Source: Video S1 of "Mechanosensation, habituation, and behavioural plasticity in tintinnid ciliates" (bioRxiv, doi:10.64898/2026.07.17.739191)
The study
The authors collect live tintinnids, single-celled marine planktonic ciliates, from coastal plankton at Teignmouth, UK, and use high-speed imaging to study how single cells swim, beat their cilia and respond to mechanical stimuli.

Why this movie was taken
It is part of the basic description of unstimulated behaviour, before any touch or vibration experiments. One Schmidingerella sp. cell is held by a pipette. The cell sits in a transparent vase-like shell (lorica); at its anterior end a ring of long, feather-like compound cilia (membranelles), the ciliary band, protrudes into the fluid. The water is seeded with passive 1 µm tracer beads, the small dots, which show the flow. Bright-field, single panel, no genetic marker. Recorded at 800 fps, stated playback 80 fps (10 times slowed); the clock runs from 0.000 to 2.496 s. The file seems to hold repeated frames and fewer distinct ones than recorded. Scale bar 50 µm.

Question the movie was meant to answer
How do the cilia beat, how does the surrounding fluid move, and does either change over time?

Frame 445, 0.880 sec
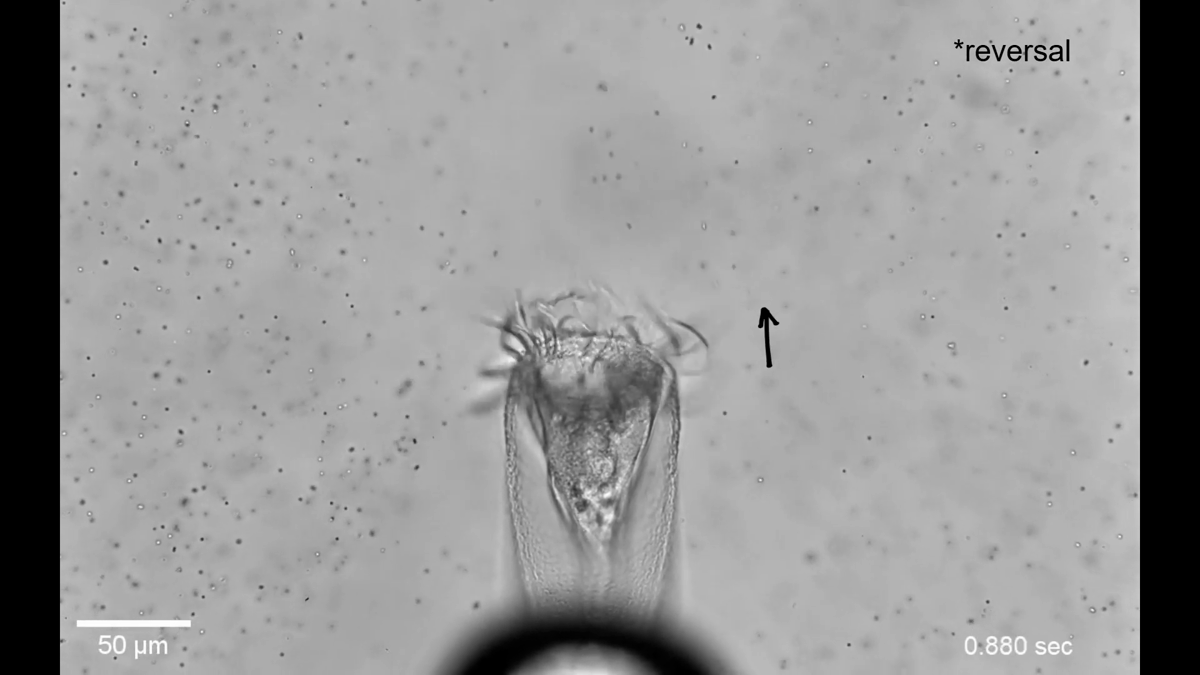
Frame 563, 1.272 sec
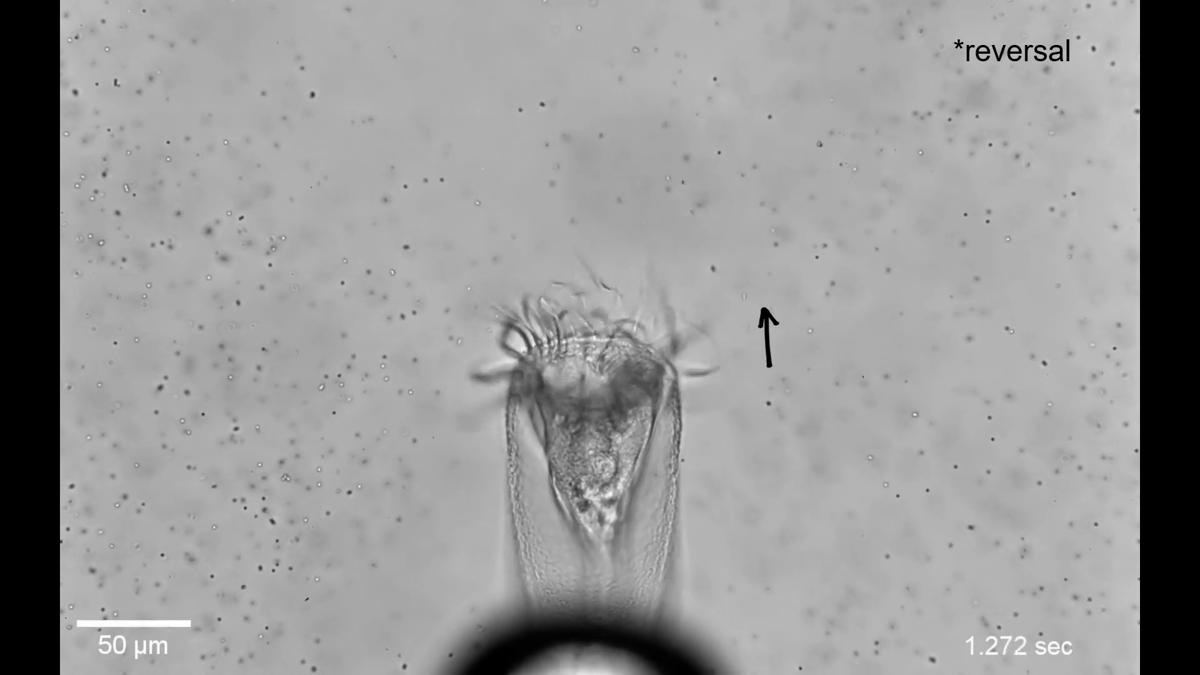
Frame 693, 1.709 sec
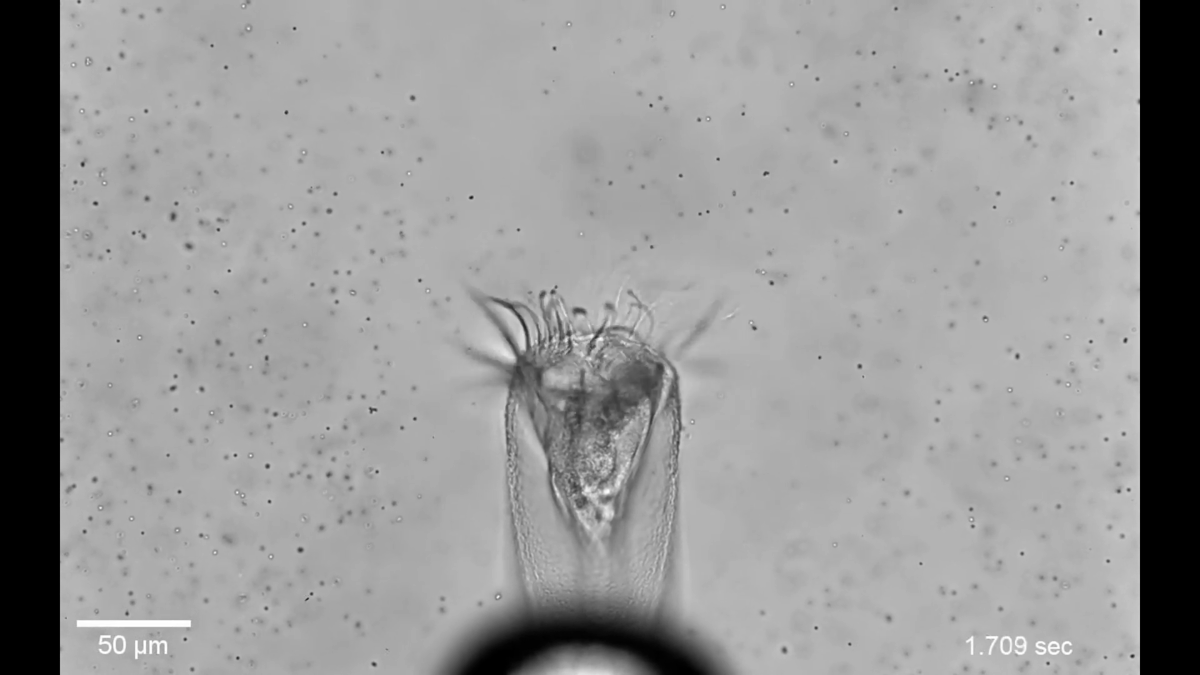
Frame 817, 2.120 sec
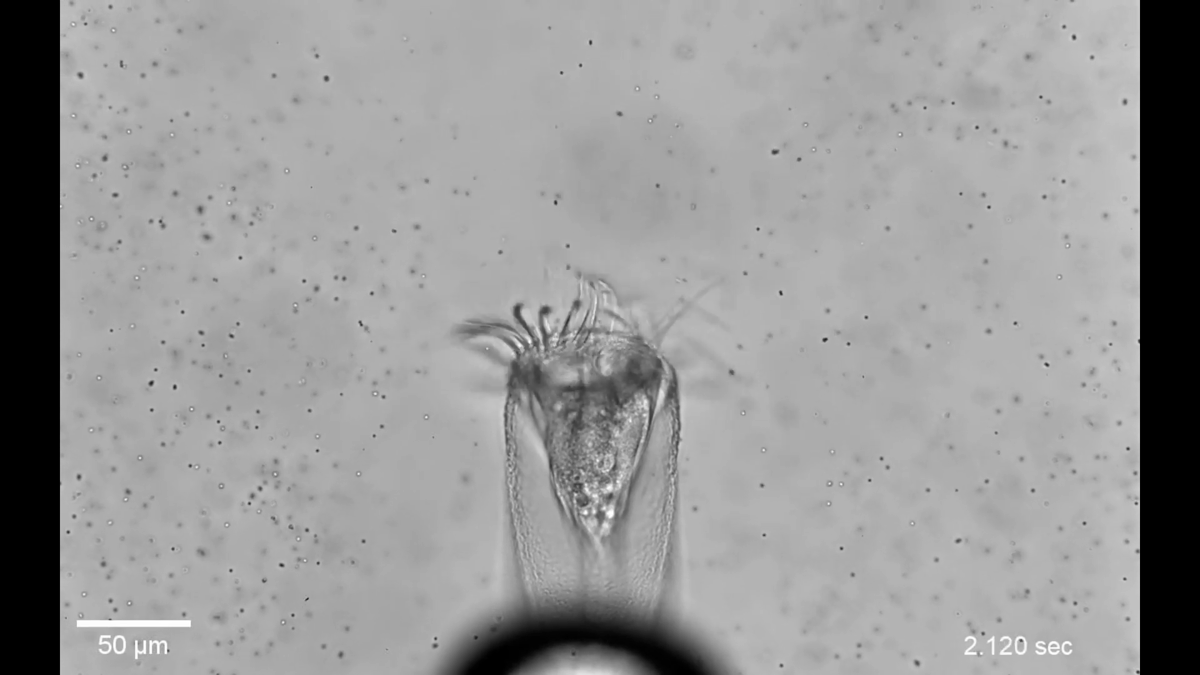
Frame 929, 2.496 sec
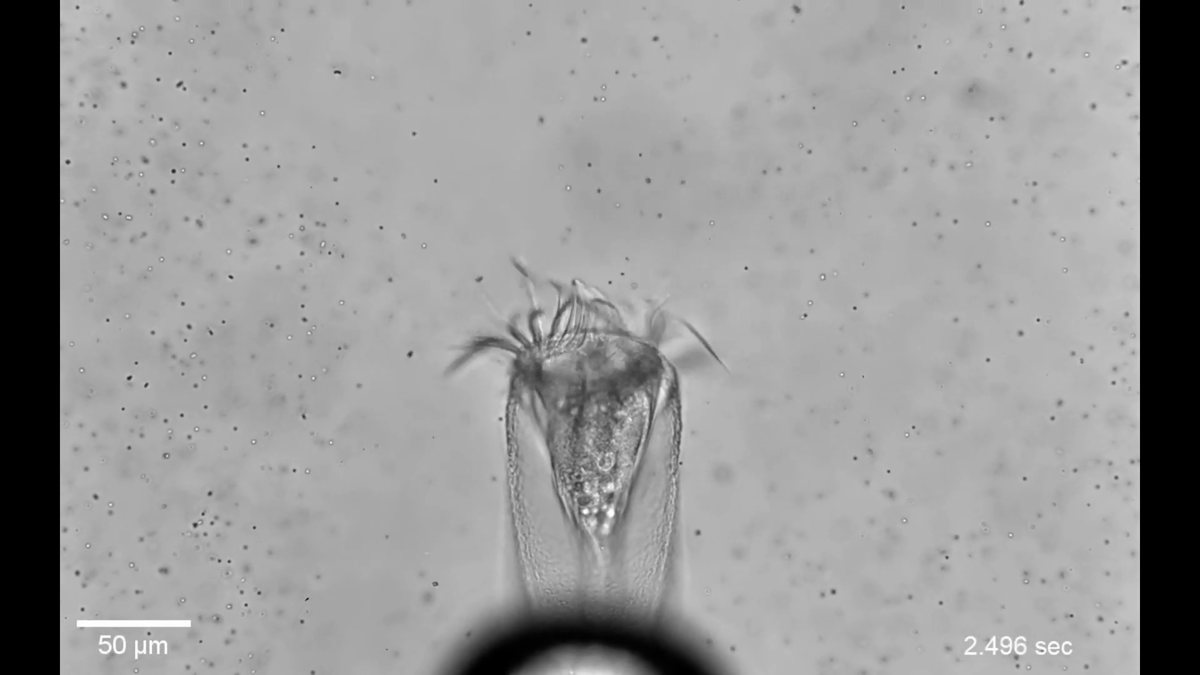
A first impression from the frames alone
The cell body shifts inward and may twist at reversal, then returns over about a second. Seen: between 0.641 and 0.710 s the body sits about 3 µm deeper. The dark oral collar extends lower, the rim looks more open and domed, the bright posterior bodies are replaced by a different pattern with darker ones, and the ring-like vacuole changes place and shape. The lorica keeps its position and sharpness. The original pattern returns progressively from about 1.7 s, alongside forward flow. Inference: the replacement of one set of inclusions by another suggests rotation about the long axis or tilt as well as axial shift. Altered torque from the band could twist the cell on its elastic stalk, or the contractile stalk and posterior cell could shorten partly. Because the shift outlasts the strongest thrust, partial contraction in the same bout as ciliary reversal remains attractive: a small version of withdrawal.

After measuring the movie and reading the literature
Cell sinks into shell when cilia reverse
In one spontaneous reversal filmed without any probe, the body of this shelled plankton cell sank about 2.5 to 3.3 micrometres into its motionless shell within about 0.1 second and came back out over about a second as the water flow it drives recovered; reversed thrust pushing on a flexible stalk is the likelier cause, but a small active contraction has not been ruled out.

A tintinnid lives on a stalk inside an open shell, and its ring of cilia both feeds and drives it. Here a pipette holds the shell, so the cell's thrust can only load the stalk and body. The reader noticed that the body shifts inward when the cilia reverse.

What cannot be settled comes first. The movie holds one reversal of one cell, force was not measured, no condition stalls the cilia, and body and flow begin together within the time resolution. Cause is therefore inferred.

What is seen: in 1 of 1 reversal the mid-body moves 3.3 um and the posterior inclusions 2.5 um into the lorica, from about 0.60 to 0.70 s, while the lorica stays within about 0.3 um. The return begins at about 1.40 s. The inclusions are not replaced: the ring vacuole and bright bodies can be followed, moving inward and blurring. I found no sideways sweep across a fixed outline, as a twist needs; a later swing of 1-2 um carries the outline and is a tilt.

The likelier cause is mechanical. Depth follows tracer flow through the event (r = -0.97), and the body is near the middle of its range when flow crosses zero, as for a flexible tether when cilia stop pulling outward and push inward. The reader's argument that the shift outlasts thrust is only partly met: halfway points agree, but the body lags flow by 0.1-0.2 s early and late in recovery. Further results go against a simple spring: depth hardly changes while plateau flow falls to -137 um/s, a hump near frames 700-730 has no partner in flow, and baseline movements do not follow flow (r = 0.10). A stop or stiffening could explain some of this; so could a small tonic contraction.

In Video S3 the body goes in 1.5-2 um with 3 of 3 touches in clip one, but stays in clearly after the probe has gone in only 1 of 3. The junction of stalk and body moves in 3-6 px although the stalk is hardly bowed, so its projection shortens by about 1 um. Elastic recoil and active contraction both predict that. S5 is confounded by the probe and my waveform index failed there; S2 is inconclusive.

Figure 1, from this recording, plots flow and beat frequency but not body position; Figure 6 tracks position only in full contractions with ciliary arrest. Figures 2-5 and 7 were not viewed. I found no report of the small shift, in a limited search that could not reach the Favella paper. The result is modest: a real small shift, probably passive recoil, with graded contraction left open.

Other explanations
1. Partial active contraction of stalk/posterior body with reversal (about 30%, alone or as a main part). For: plateau despite falling flow, lag in recovery, greater anterior displacement and widening (y 510: left edge out 1.9, right 0.8 um), projected shortening of an unbowed stalk in S3, a contractile stalk in these cells. Against: displacement scales with flow in both directions and is near-midway at zero flow (one event); about 3 um against about 40 um for full contraction; cilia keep beating, whereas full contraction comes with arrest; return in about 1 s, not about 5 s. These differences exclude the full reflex, not a graded one. Stalk bowing of 7 px in S3 clip two coincides with probe contact and supports neither side.
2. Twist about the long axis (about 5% as main cause). For: changed inclusion pattern. Against: inclusions followable, no coherent sideways sweep at onset, later shift carries the outline. No second focal plane.
3. Focus change or pipette drift (about 3%). Against: lorica sharp and fixed while landmarks translate. Focus change contributes to the altered look.
4. Probe push, touch movies only: a real confound in S5 (depth against probe area r = -0.81) and in 2 of 3 S3 touches, where the return comes close to withdrawal. It cannot act in S1.
Remainder about 7%: other causes, including pressing against a stop at the lorica rim.

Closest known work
Nearest opened: source preprint 10.64898/2026.07.17.739191 (passages). Same cells, flow reversal in spontaneous ciliary reversals, and full stalk contraction of about 40 um at 205 um/s with re-emergence at 6.8 um/s. Left as new: a micrometre-scale body shift during reversal, measured here in one spontaneous event and three touches, and its correlation with flow in that one event.
Its ref. 52 (Favella electrophysiology: depolarisations with reversals, action potentials with contraction) is the likeliest prior report; known only through the preprint, not found by title search, so novelty is unproven.
PMC9306737 (opened, tintinnid ultrastructure): search for peduncle, contract, retract, withdraw found no match.
Not opened, openings seen in search only: PMC7384128 (Schmidingerella oral apparatus), PMC6189993 (Vorticella review: ciliary flow and stalk contraction), PMC4786038 (modelled ciliate deformation by thrust).

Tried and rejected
Beat-frequency oscillation of the body as proof of loading: body spectra peak at about 50 or 60 Hz, and so partly does the lorica, not at the 36 Hz cilia peak; Nyquist 75 Hz; rejected. Baseline micro-movements following flow: r = 0.10; rejected. Chained tracking for absolute return: lorica drifts 0.9 um; replaced by direct reference. First S5 lorica tracker hit its bounds, and the lower-wall tracker again; inclusions re-tracked in image coordinates with the upper wall as control. S5: early touches 10 of 10 at 6.5-8.9 px (3.7-5.1 um; 35 px = 20 um), late touches 10 of 10 at 1.2-3.8 px, similar probe movement: suggestive only, because my waveform index did not track body depth with the probe out (r = -0.07 and -0.03), so reversal was not scored per touch. S3 clip two before contact (frames 2545-2660): body in by 5-9 px with altered cilia and no probe contact, but not scored as a reversal. First S3 arc-length measure was noisy; replaced. Anterior S3 landmarks (x 610 and beyond, and rim) matched poorly (NCC mostly below 0.65) and were not used. S2: rim down about 5 px while lorica moves about 4 px up, NCC 0.3-0.5; inconclusive. PIV box above the cell failed (zero or aliased); flank boxes used.

